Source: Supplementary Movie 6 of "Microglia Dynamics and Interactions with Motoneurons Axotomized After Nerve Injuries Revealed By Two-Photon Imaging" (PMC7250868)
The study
The authors film microglia by two-photon microscopy in living 350 µm slices of adult mouse spinal cord, to see how they behave around motoneurons with intact axons and around motoneurons whose axons were cut in the sciatic nerve.

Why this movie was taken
It is the uninjured control for movies made 7 and 10 days after nerve cut. In CX3CR1-GFP heterozygous mice, the lateral gastrocnemius muscle was injected with CTb-555, which travels back to its motoneurons; a week later the sciatic nerve was exposed and closed without cutting (sham), and slices were made 7 or 10 days after that. White: GFP in microglia. Red: CTb-555 in the motoneuron, as granules that do not fill the cell body evenly; GFP can also bleed into the red channel. Single panel. Printed clock 0 to 15.08 min over 30 frames, about 31 s apart (the supplement says 32.19 s and a 5 min total, which does not fit the clock). Scale bar 10 µm. Stacks used 1.5 µm steps; how they are displayed is not stated.

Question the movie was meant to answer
How do microglia processes behave near the cell body of an uninjured motoneuron, and do they contact it?

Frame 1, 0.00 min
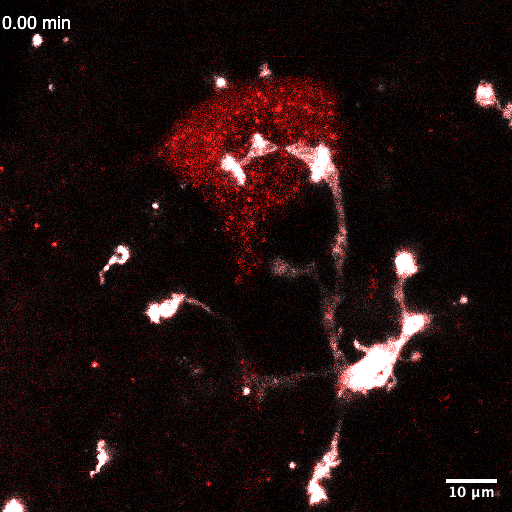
A motoneuron and a neighbouring microglial cell share this patch of living spinal cord. The motoneuron took up CTb-555 at its terminals in the gastrocnemius and carried it back along its axon, so granular tracer, probably in endosomes and lysosomes, marks a cell body about 35 µm across that tapers into what is probably a proximal dendrite. GFP made from the CX3CR1 locus fills the microglial cell, whose body lies about 40 µm away.

In intact tissue, microglia keep their bodies nearly still while actin-driven processes extend and retract, sampling neurons and synapses and responding to cues such as ATP. This sham control asks how much of that sampling reaches a motoneuron whose axon was not cut in the nerve.

Contact already looks likely: one long process reaches the motoneuron and arches across it, ending in bulky GFP-rich swellings joined by thinner stretches. If the image is a depth projection, however, the process could pass above or below the membrane. The cell's other branches reach into surrounding neuropil, and small separate GFP spots beside the motoneuron are probably processes cut by the imaged volume. The few, thick, blunt-ended branches may partly reflect slicing, which can itself activate microglia. One frame cannot show whether the contact is stable or brief.

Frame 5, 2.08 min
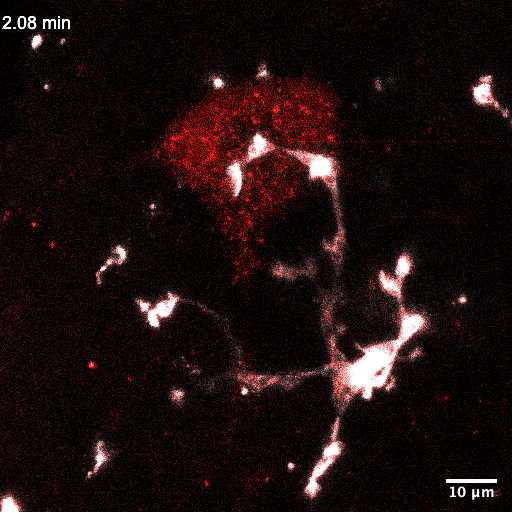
The microglial cell is remodelling its process tips while its body stays in place, which fits surveillance rather than migration. The process over the motoneuron keeps its route for the full two minutes, but its end reshapes: the blunt terminal swelling draws out into a tapered tip that advances about 2 µm toward the probable dendrite, while the swelling at the motoneuron's edge becomes more compact. The association is therefore more than a momentary touch, though membrane contact remains unproven.

Away from the motoneuron, a short branch ending in a single bulb grows a side bud from about 1 min, and by 2.08 min the bud is about 4 µm long. The original bulb shrinks meanwhile, so cytoplasm may be flowing into the new branch, probably as local actin assembly pushes it out. Another process's tip has also forked. Farther out in the neuropil, the tip of a further branch comes into view from about 0.5 min; it may have grown in, but isolated GFP fragments also change brightness, so the tissue may be shifting through the imaged depth.

Because remodelling occurs at separate tips, nothing yet suggests that the motoneuron specifically attracts processes. The motoneuron's tracer dims by about a fifth, but its shape does not change, so bleaching is likelier than a response.

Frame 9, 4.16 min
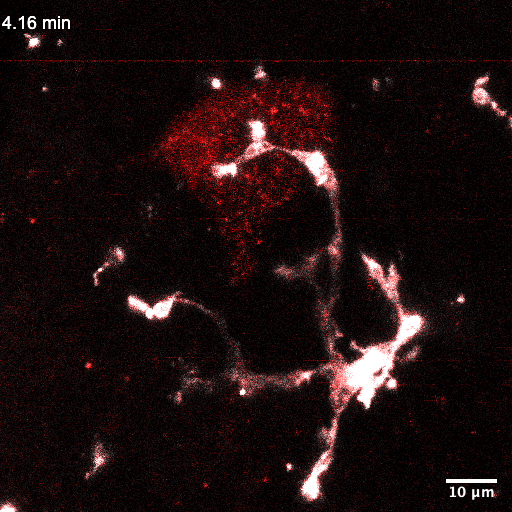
The microglial cell keeps its hold over the motoneuron but redirects its probing there. The tip that had been advancing toward the probable dendrite curls, briefly spreads into a thin flap, draws back about 4 µm and rebuilds as a blunt end pointing sideways across the soma. From about 3.6 min the swelling behind it pushes out a new protrusion roughly 3 µm long. The stable route with a labile end suggests an anchored shaft whose actin is rebuilt locally, scanning successive patches of the cell.

Away from the motoneuron, the side bud has become the leading branch, extending about 5 µm by 3.64 min and then stalling, while the original bulb thins and collapses. This supports transfer of cytoplasm between branches, though a short spike reappears at the fork by 4.16 min. At the tip that had forked, one lobe shortens while another lengthens by about 2 µm, so the end becomes V-shaped. A dim branch beside the shaft, whose blunt end points toward the probable dendrite, also raises an arm back toward the shaft.

Remodelling remains cell-wide and the soma stays put, so this still fits surveillance rather than recruitment to the motoneuron, which shows no clear response.

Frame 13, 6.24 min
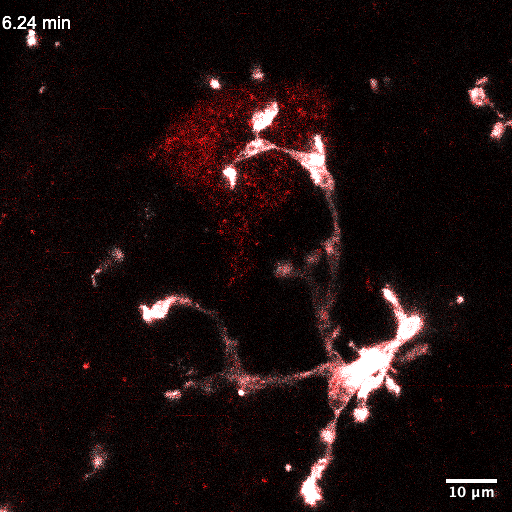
The microglial cell now overlaps more of the motoneuron by enlarging a probe from an anchored process. The protrusion that began near 3.6 min lengthens by about another 3 µm, spreads into a broad flap by about 5.2-5.7 min, then narrows into a slanted lobe on a thin neck. The swelling at the motoneuron's edge sends up a spike of about 2 µm, while the terminal tip gives up its sideways probe, rounds up and regrows toward the probable dendrite. These successive spreading and narrowing phases suggest local actin assembly and retraction, with cytoplasm moving through the neck.

Away from the motoneuron, the forked branch fails: its former leader withdraws, the neighbouring spike briefly thickens, and by 6.24 min only one short stub remains. The V-shaped tip likewise draws in its long arm by about 2.5 µm. Yet the microglial cell body also extends small bulb-tipped protrusions on its far side, so growth is not confined to the motoneuron. Local cues could be stabilising the overlying shaft, but targeted attraction is unproven. The motoneuron shows no clear response.

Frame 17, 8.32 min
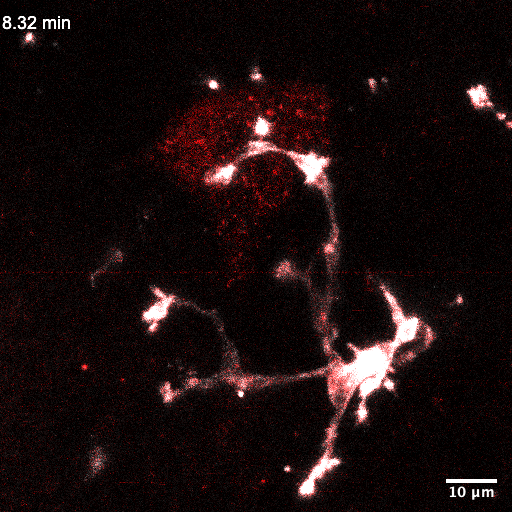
The microglial cell reverses its expansion over the motoneuron, keeping the shaft but swapping one set of probes for another. The slanted lobe collapses into a compact bulb within about 30 s and stays that way on its short neck, while the spike at the motoneuron's edge is absorbed into its swelling by about 7.3 min. The gain in overlap was therefore transient.

The terminal tip rounds up, briefly probes toward the probable dendrite again, then from 7.8 min swings sideways and extends roughly 3 µm across the soma. By 8.32 min the edge swelling sends a short new point outward. This turnover could reflect local actin disassembly freeing material for new protrusions, though no actin is labelled here.

Away from the motoneuron, the stub left by the failed fork regrows about 3 µm by 7.28 min and withdraws as far again by 8.32 min. Another branch's swollen end sprouts spikes, a process near the microglial body lengthens and curls, and the process on its far side gains a side bud. Probing therefore remains cell-wide, and the motoneuron shows no clear response.

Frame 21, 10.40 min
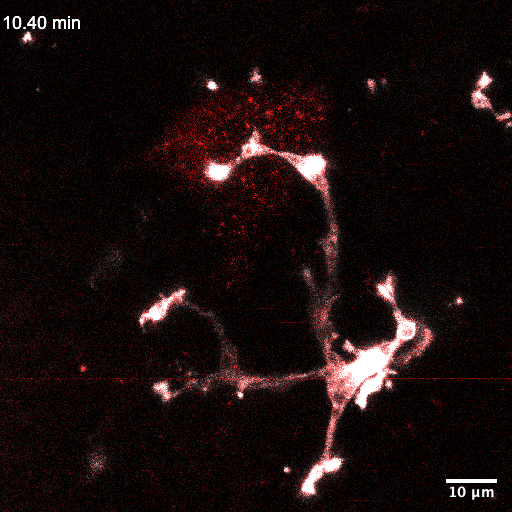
The microglial cell pulls in its probes over the motoneuron while keeping the shaft that carries them. The bulb that had stood on its neck since about 7 min drains into the shaft, mostly between 8.84 and 9.36 min, leaving a short, pointed stub as the shaft beneath it swells, consistent with cytoplasm flowing back. The edge swelling's point lengthens to 8.84 min, then retracts until the swelling is rounded. The terminal tip extends slightly, curls into a cup by 9.36 min and compacts into a bulb. The cup could be a folding membrane ruffle; no engulfed cargo is visible. Probes here therefore last minutes at most, whereas the shaft has persisted for over ten.

Beside the shaft, the dim branch that had kept a blunt or rounded end pointing toward the probable dendrite loses it: between 8.84 and 9.88 min it withdraws about 4 µm, and by 10.40 min only a thin spike stands close to the shaft. Whether this branch had touched the dendrite is unresolved. Elsewhere the process near the microglial body first shortens, then regrows about 4 µm and forks, and a separate process at the edge of the field puts out a bud about 3 µm long. Retraction is thus local rather than general. The motoneuron shows no clear response.

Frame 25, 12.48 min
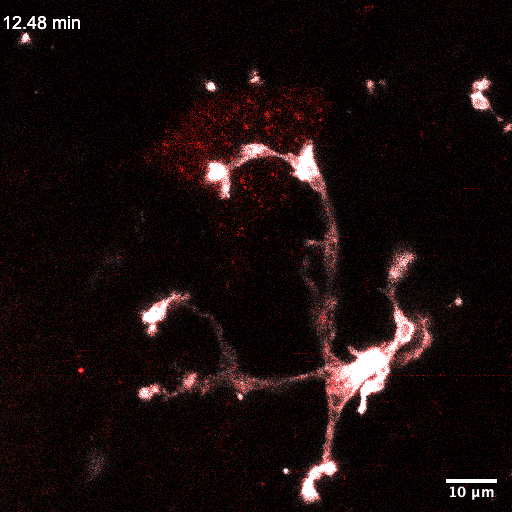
The microglial cell starts probing over the motoneuron again, after the pullback of the previous two minutes. The middle stub flattens into the shaft by about 11.4 min, finishing the retraction there. The swelling at the motoneuron's edge then sharpens and by 11.96 min has put out a spike 2-3 µm long, which broadens into a tapered point. The terminal bulb stays compact, but from 11.96 min a spur buds at its neck and reaches about 4 µm across the soma by 12.48 min. Such fast outgrowth suggests local actin polymerization, and new probes arising from swellings suggest these act as reserves of membrane and cytoplasm.

The shaft itself also sprouts a side twig of about 4 µm, while the neighbouring short branch becomes thinner and longer. Away from the motoneuron, the forked process near the microglial body merges into one bulb and advances roughly 5 µm, and another tip extends about 3 µm. Renewed growth is thus cell-wide, which still argues against recruitment specifically to the motoneuron; the motoneuron shows no clear response.

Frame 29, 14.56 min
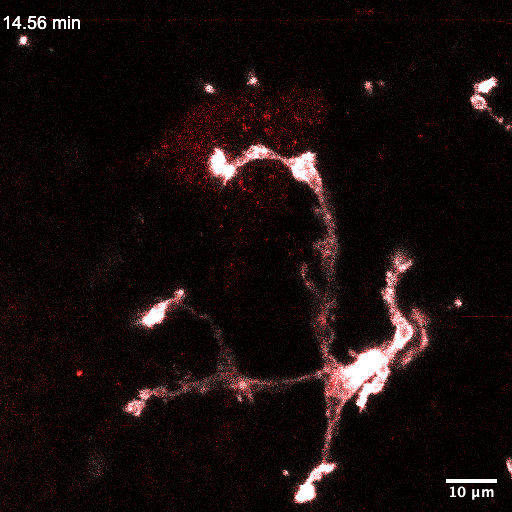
The microglial cell takes back the probes it had just put out over the motoneuron, while the shaft carrying them holds its route past 14 min. The terminal spur thickens at 13.00 min, then merges with its bulb by 13.52 min. The combined mass elongates and by 14.56 min puts out a blunt lobe of about 2 µm on the opposite side, leaving only a short point where the spur was. The edge swelling absorbs its spike by 13.52 min, then raises a small corner. This reuse supports swellings acting as reserves, probably with actin disassembling on one side and assembling on another.

The shaft's side twig shrinks to a stub. Near the microglial body, the bulb that had advanced shrinks as its neck thickens, suggesting cytoplasm flows back. Meanwhile a process on the far branch advances about 4 µm away from the motoneuron, so tips still behave independently. The motoneuron shows no clear response, and membrane contact remains unresolved.

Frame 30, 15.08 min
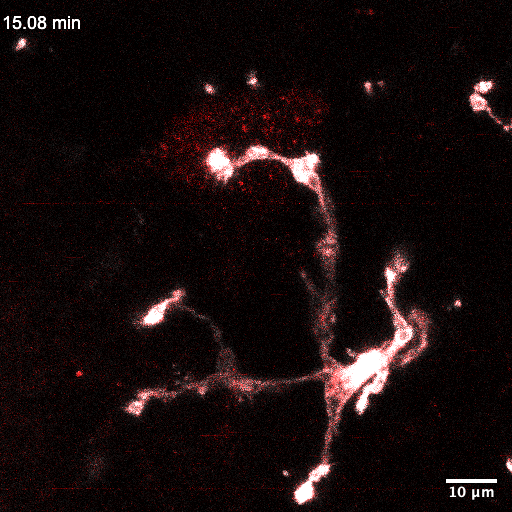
The microglial cell ends the recording still reshaping its tips while its hold over the motoneuron persists. In this last half minute the terminal mass gathers its blunt lobe and most of the remaining point into one broader, rounder bulb, while the swelling at the motoneuron's edge sharpens its corner into a small knob. The shaft draws in the rest of its side twig and bunches into a compact swelling lower down, and the neighbouring short branch straightens and thins. Near the microglial body, the thickened neck slims again, so cytoplasm probably shuttles both ways between neck and tip.

Over 15 minutes, then, a microglial process stays associated with this uninjured motoneuron while its probes turn over within minutes, without enveloping it. Similar turnover elsewhere on the cell fits general surveillance, although slicing may have altered that behaviour. Persistent overlap makes contact plausible but does not prove it. The motoneuron shows no clear response.

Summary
CX3CR1-GFP microglia sample their surroundings by building and dismantling process tips, probably through local actin turnover; Arp2/3-dependent actin is required for surveillance in other work (PMC12993954). Here the cell body stays within about 1 µm of its place, and one long process lies across a CTb-labelled motoneuron at 0.00 min and keeps its route to 15.08 min, so a persistent shaft carries short-lived probes.

Over the motoneuron, a middle protrusion appears near 3.6 min, spreads at about 5.2-5.7 min, becomes a bulb by 7 min and is reabsorbed by 11.4 min. The edge swelling repeatedly raises and withdraws spikes of 2-3 µm, and the terminal tip turns toward the probable dendrite, then sideways. A spur of about 4 µm forms by 12.48 min and merges into the terminal bulb by 13.52 min. A second, dimmer branch points a blunt end toward the probable dendrite until 8.84 min, then withdraws about 4 µm in a minute.

Away from the motoneuron, other tips also fork, shrink and regrow on their own schedules. This fits cell-wide surveillance, although slicing could have partly activated the cell. The tracer falls to about a third of its starting level in soma and dendrite alike, mostly as expected from bleaching, so it reveals no motoneuron response.

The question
The movie answers this partly. Near this uninjured motoneuron, the microglial cell keeps one process over the cell body for all 15 minutes while its probes turn over within minutes. Frames at 0.00, 4.16, 8.32, 12.48 and 15.08 min show the persistent shaft and its changing endings. The cell neither migrates toward the motoneuron nor envelops it. Tips over the motoneuron change about 27% of their outline area per frame, and a branch away from it about 26%, so there is no sign of specific attraction. The authors describe control processes that scan briefly and retract quickly; that fits the probes and the dimmer branch, but not the persistent shaft. In their 7-day axotomy movie, by contrast, one process lengthens by well over 10 µm to reach a motoneuron.

Contact is plausible but unproven: neither membrane is labelled, and a depth projection could superimpose separate structures. Slicing itself could also promote contact: in hippocampal or cortical slices, microglial coverage of neuronal somata doubled, from 4% to 8%, straight after cutting (PMC11208608). One microglial cell and one motoneuron cannot establish typical uninjured behaviour or a difference from axotomy.

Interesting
The swelling at the motoneuron's edge holds its position while its spikes come and go. It could be an adhesion site resembling the somatic microglia-neuron junctions described in brain. Confidence is low; P2Y12 and Kv2.1 staining and electron microscopy would test this. P2Y12 blockade would be informative because it leaves general surveillance intact (PMC5783715): it should loosen a junction without stopping the probing.

Bulbs often shrink as neighbouring branches or necks thicken, as when the middle bulb drains at 8.84-9.36 min. Swellings may store cytoplasm and membrane for new probes. Confidence is moderate for redistribution and low for mechanism, since GFP in the bulbs is saturated and focus changes also alter apparent volume. Photoactivatable GFP, a membrane marker and an actin reporter could separate these.

The far branch advances about 8 µm away from the motoneuron between 4.16 and 15.08 min, after correction for tissue drift, while tips over the motoneuron mostly reverse. It may follow a local cue or simply be under less constraint. Confidence is low to moderate because this branch first comes into view only after the movie starts, and isolated GFP fragments fade in some places and brighten in others, suggesting axial drift. Tracking tips in drift-corrected stacks, with and without purinergic blockers, would test it.

